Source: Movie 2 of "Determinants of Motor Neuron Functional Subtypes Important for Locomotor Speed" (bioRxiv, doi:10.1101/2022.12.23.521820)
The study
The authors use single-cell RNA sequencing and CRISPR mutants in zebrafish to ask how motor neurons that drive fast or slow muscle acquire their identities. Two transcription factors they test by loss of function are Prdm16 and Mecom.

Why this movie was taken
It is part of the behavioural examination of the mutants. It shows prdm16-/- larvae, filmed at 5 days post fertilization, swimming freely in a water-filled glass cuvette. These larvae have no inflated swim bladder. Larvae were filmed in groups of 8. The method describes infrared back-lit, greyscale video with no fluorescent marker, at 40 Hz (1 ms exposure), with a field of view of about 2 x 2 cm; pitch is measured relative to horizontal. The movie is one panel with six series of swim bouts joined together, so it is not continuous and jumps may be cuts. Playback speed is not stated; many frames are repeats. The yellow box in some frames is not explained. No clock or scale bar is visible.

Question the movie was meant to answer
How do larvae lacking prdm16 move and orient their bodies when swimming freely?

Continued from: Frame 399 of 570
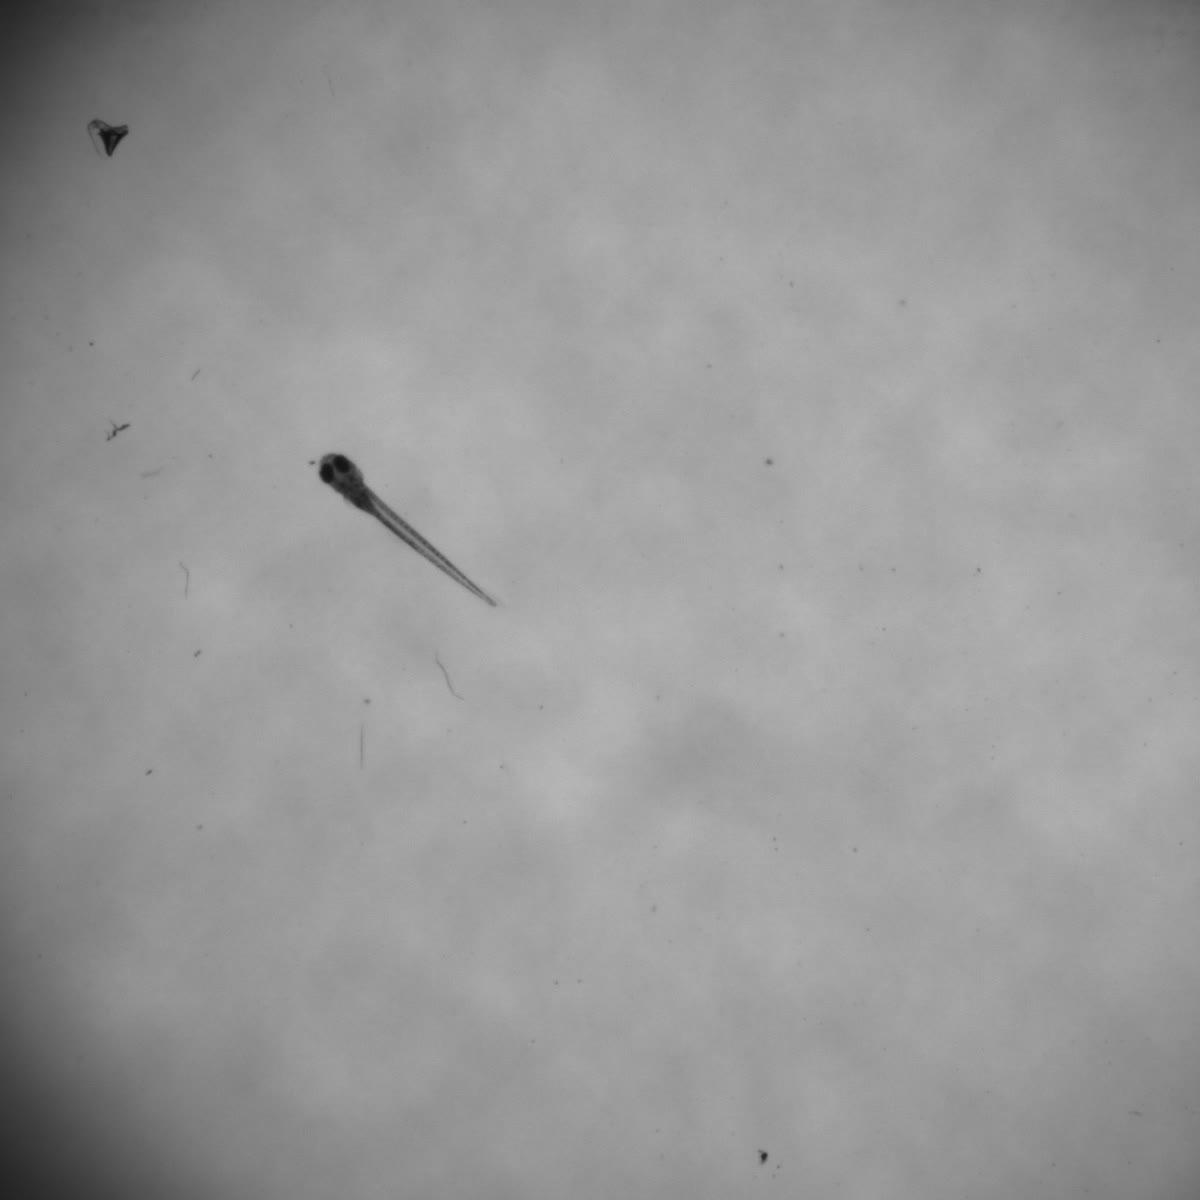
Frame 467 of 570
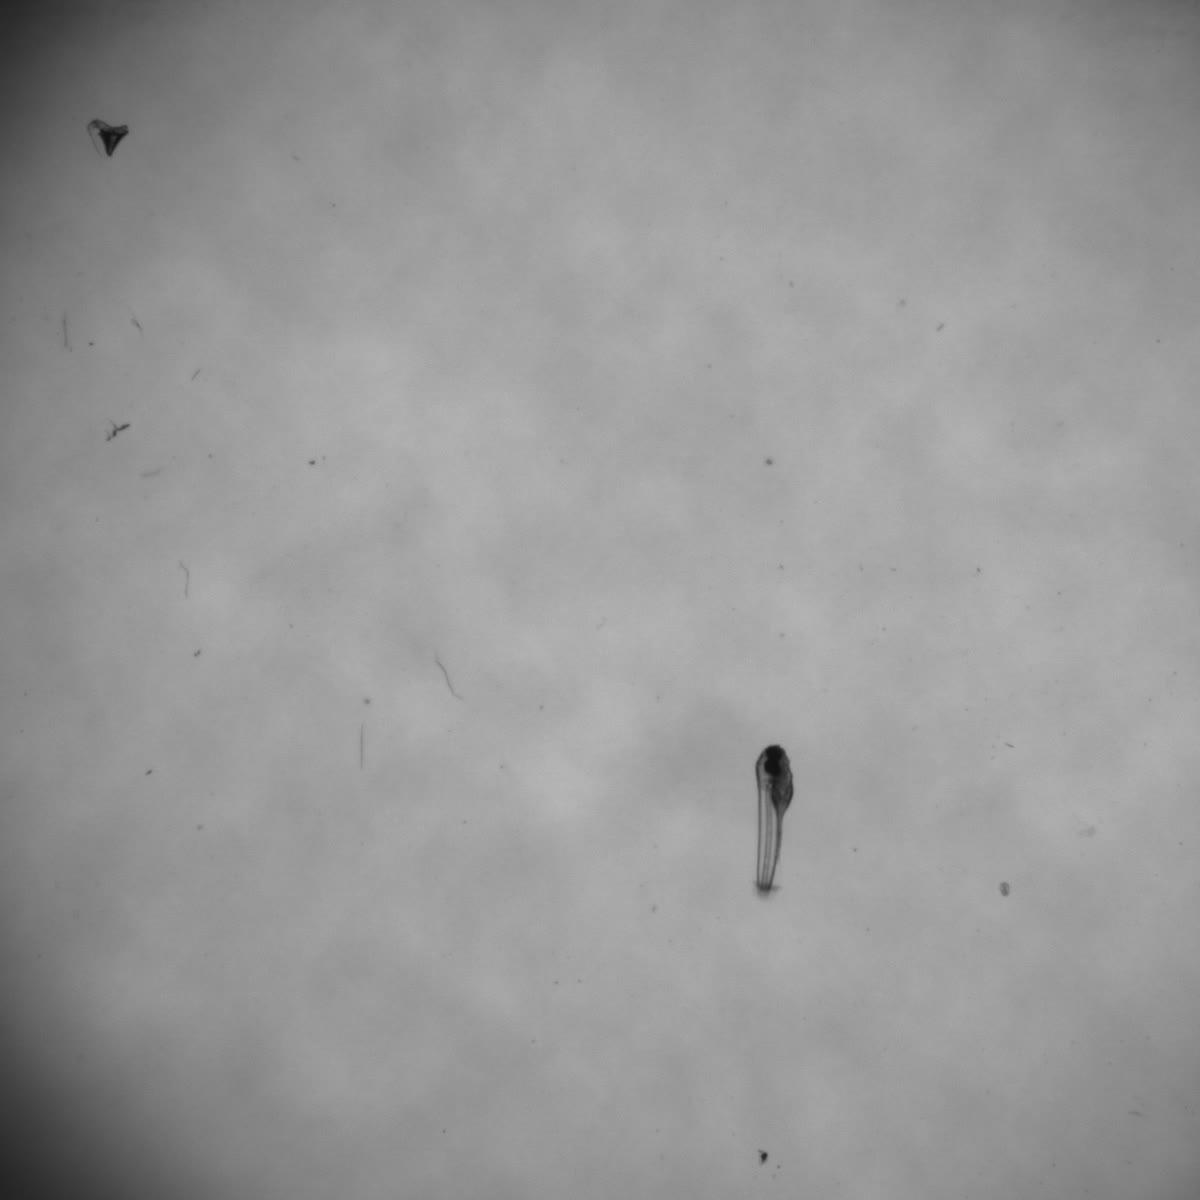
The mutant somersaults: in quick succession it pitches backward through two full turns, so balance fails outright rather than merely allowing a steep posture. First the larva of the last note bends its whole trunk and climbs about 1.5 body lengths in two bouts, rolling belly down and ending almost vertical.

A new series shows a larva about 60° nose-up that makes an S-bend, is next seen head-down, then glides belly down and 7–17° nose-up. A bout then drives it up, onto its back, head-down and round to level, and straight round again. Its belly faces outward in both loops and its back is arched inward, which probably needs strong dorsal trunk contraction, though sideways bends in a rolled body can look similar. Sinking does not require such loops, so missing bladder gas cannot explain them well; failed vestibular control, or bout torque nothing stops, fits better.

Level and belly down once more, it sinks about 0.8 body lengths while the nose drifts from 8° up to over 20° down, as in passive rotation. A run of beats then swings it upward by nearly a body length. It ends near-vertical but foreshortened to about 60%, so partly toward or away from the camera.

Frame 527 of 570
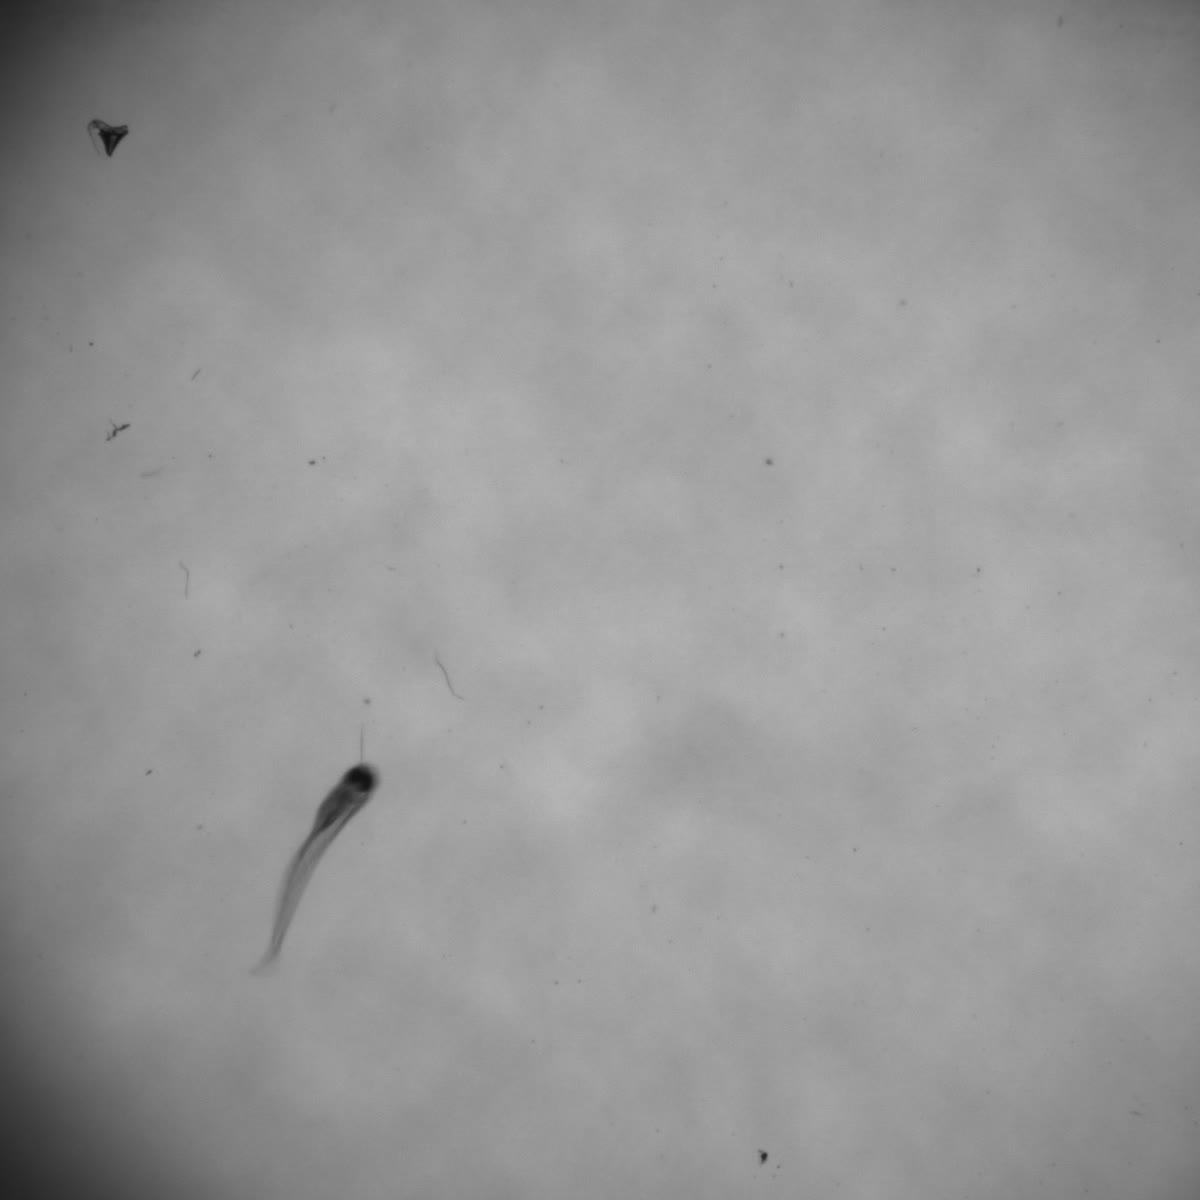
The mutants keep tumbling, with two larvae at times in view. The larva of the last note rolls until both eyes show, becomes more foreshortened and sinks over half a body length before a beat checks its fall. Meanwhile a second larva, about 60° nose-up but belly down, climbs with its own beats, so correct roll and steep pitch can go together.

In the next series a rolled, steep larva slips tail-first and then throws deep whole-trunk bends one after another. It flips between head-up, head-down and belly-up and reverses heading repeatedly, yet stays within about a body length of the same place, so strong motor output turns it instead of lifting it. It comes out belly down and leaves at the edge, about 35–40° nose-down. Another larva climbs past obliquely, belly down and about 45–50° nose-up.

In the last series a near-vertical, rolled larva bends its whole trunk, is seen head-down, and comes up near-vertical with its belly uppermost, probably another loop, though the steps between frames leave its direction uncertain. It then sinks, nose falling slightly, and starts a bout while partly inverted. Vigorous but poorly stabilized swimming fits this better than weakness.

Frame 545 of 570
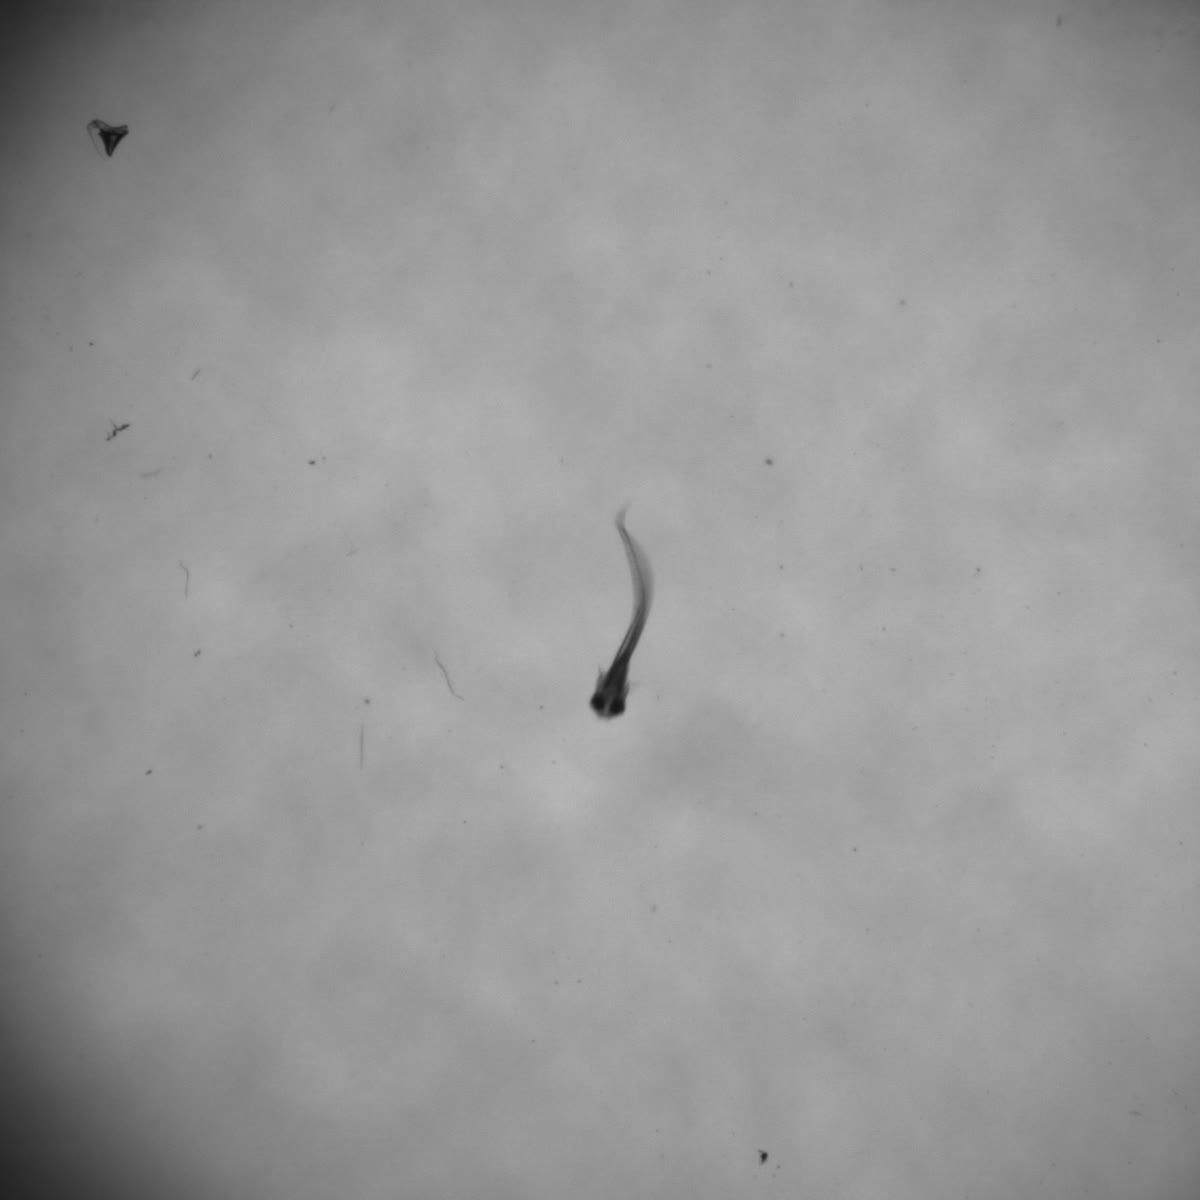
The mutant cycles rapidly through climbing, inversion, righting and a head-over turn, so it can reach a normal posture but does not keep it. A bout first rolls it until both eyes show; deep whole-trunk bends, probably from strong alternating motor neuron activity, then reverse its heading and lift it about one body length. It next heads back the other way, 20–26° nose-up with its belly uppermost. An S-bend with both eyes in view follows, and it comes out belly down and only about 7° nose-up. Vestibular righting probably contributes to this half-roll, though the trunk wave that accompanies it could also produce it.

It glides forward, losing a little height, while the nose drifts to just below level. A new bout then throws the head up to about 55°; the body is next seen folded and strongly foreshortened higher up, then almost vertical, head down, eyes side by side, with an S-bend. It therefore probably went over the top, rolling as it went. A head-down turn cannot offset sinking, so compensation for missing bladder gas does not explain every steep posture; unstable balance fits better here.

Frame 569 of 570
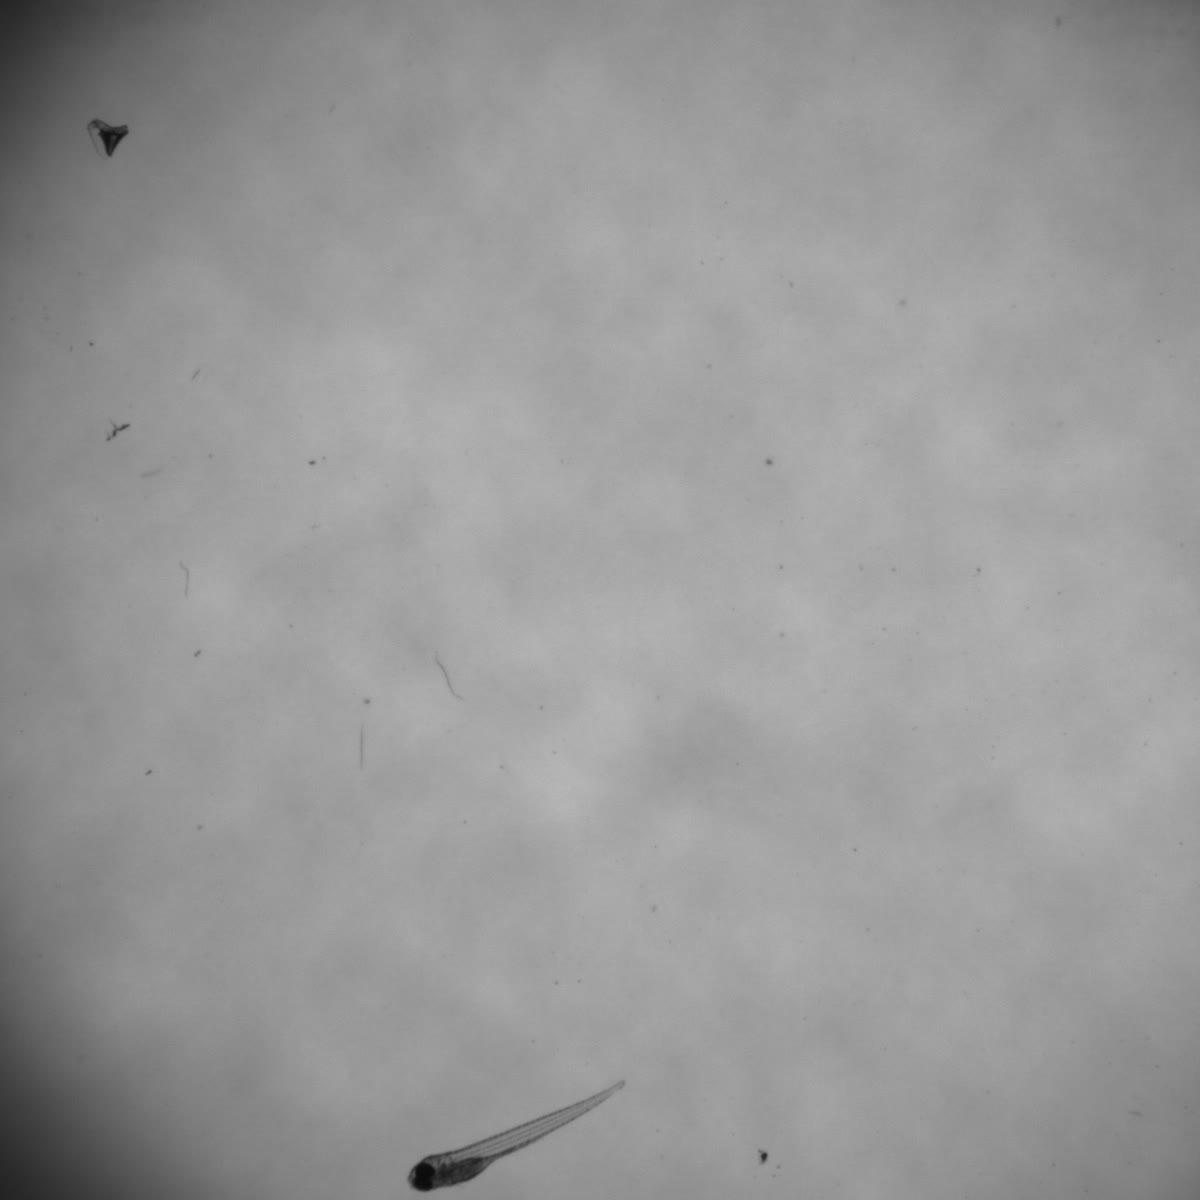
The mutant recovers from its head-down turn toward a normal posture, but sinks throughout. Its roll corrects first: the eyes come close to overlapping and the belly faces the lower side while the nose still points about 60° down. It then drops about one body length, almost vertically, with its trunk straight and pitch steady, as expected of a dense larva gliding without bladder gas.

The tail then bends, and over the same few frames the larva turns to about 35° nose-down and shifts forward. Two further small forward shifts, probably weak bouts, bring it to about 25° nose-down, and between them the nose slips back by a few degrees. Recovery therefore comes in steps tied to swimming, while gliding does not level the body. In wild-type larvae too, nose-up rotation is known to come mostly with bouts, so this probably reflects a surviving vestibular or bout-linked righting response. The larva ends about two body lengths lower.

Larvae lacking Prdm16 can thus swim vigorously and sometimes right themselves. What they lack is reliable control of posture; whether its cause lies in motor neurons, hindbrain or inner ear cannot be seen here.

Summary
In larval zebrafish, spinal circuits alternately excite left and right motor neurons, sending axial bends tailward. In wild-type larvae, vestibular pathways steer posture and bladder gas offsets weight. Here, larvae lacking Prdm16 and bladder gas swam in bouts and sank between them. In the first series (31–185) a larva climbed, turned, climbed nearly four body lengths with brief inversion (51–68), then sank through many weak, tail-restricted bouts, rolled throughout, as pitch fell from about 45° to level. In the second (186–257) and third (258–413), larvae climbed steeply and sank, often rolled or partly belly-up. In the fourth (414–478) a larva made two full backward somersaults (428–440), levelled, and swung up again. The fifth (479–509) showed rapid tumbling in place (489–501), and the sixth (510–570) a probable loop (515–519), inversion, brief righting (538–542), a head-over turn (543–545), and a stepwise recovery to about 25° nose-down. Individual identity is uncertain across series, and real durations are unknown.

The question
Larvae lacking prdm16 swim vigorously but cannot hold a stable dorsal-up orientation. They range from vertical to head-down, roll onto their sides or backs, and somersault (428–440), reaching level, belly-down posture only briefly (51, 424–428, 442–450, 538–542). Missing buoyancy alone does not explain this. In the companion movie, control larvae raised without swim bladders sink at a similar rate per frame and also drift nose-down between bouts, yet they stay belly down in most frames. Their median pitch is about 32° nose-up against 55° here, and they are steeper than 60° in about 13% of frames against 47%. Sinking and some nose-up posture therefore fit the empty bladder; the rolling, inversion and loops need something more. The movie cannot say whether that lies in motor neurons, hindbrain or inner ear. The series are few and probably selected.

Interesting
1. The postures resemble a balance defect. Larvae with vestibular impairments do not stay dorsal-up, whereas mildly sinking larvae do (PMC10849565), and vestibular loss also tends to leave the bladder under-inflated (PMC10281257). Prdm16 acts in the developing mouse inner ear (PMC9790675). One vestibular fault could thus explain both the empty bladder and the somersaults. This is a guess. Test otoliths, hair cells and tilt-evoked eye movements, then remove or restore prdm16 only in motor neurons.

2. Between bouts the nose falls whether the larva is belly down (448–454), rolled (134–145) or belly-up (208–215, 238–246), but hardly at all near vertical (331–360). That fits a passive torque, present in controls too, so the mutants probably differ in what their bouts do. Fairly sure for the pattern. Test by dropping anaesthetized mutants and bladderless controls at set pitches and rolls.

3. Bends are either weak and tail-restricted (98–101, 117–119) or involve the whole trunk (39, 265, 402), and in somersaults the back seems arched inward (430, 437). Slow and fast motor pools may both still work, with dorsal muscle driven too strongly. The contrast is fairly sure, the recruitment a guess. Test with high-speed two-camera kinematics and recordings from identified dorsal and ventral motor neurons.

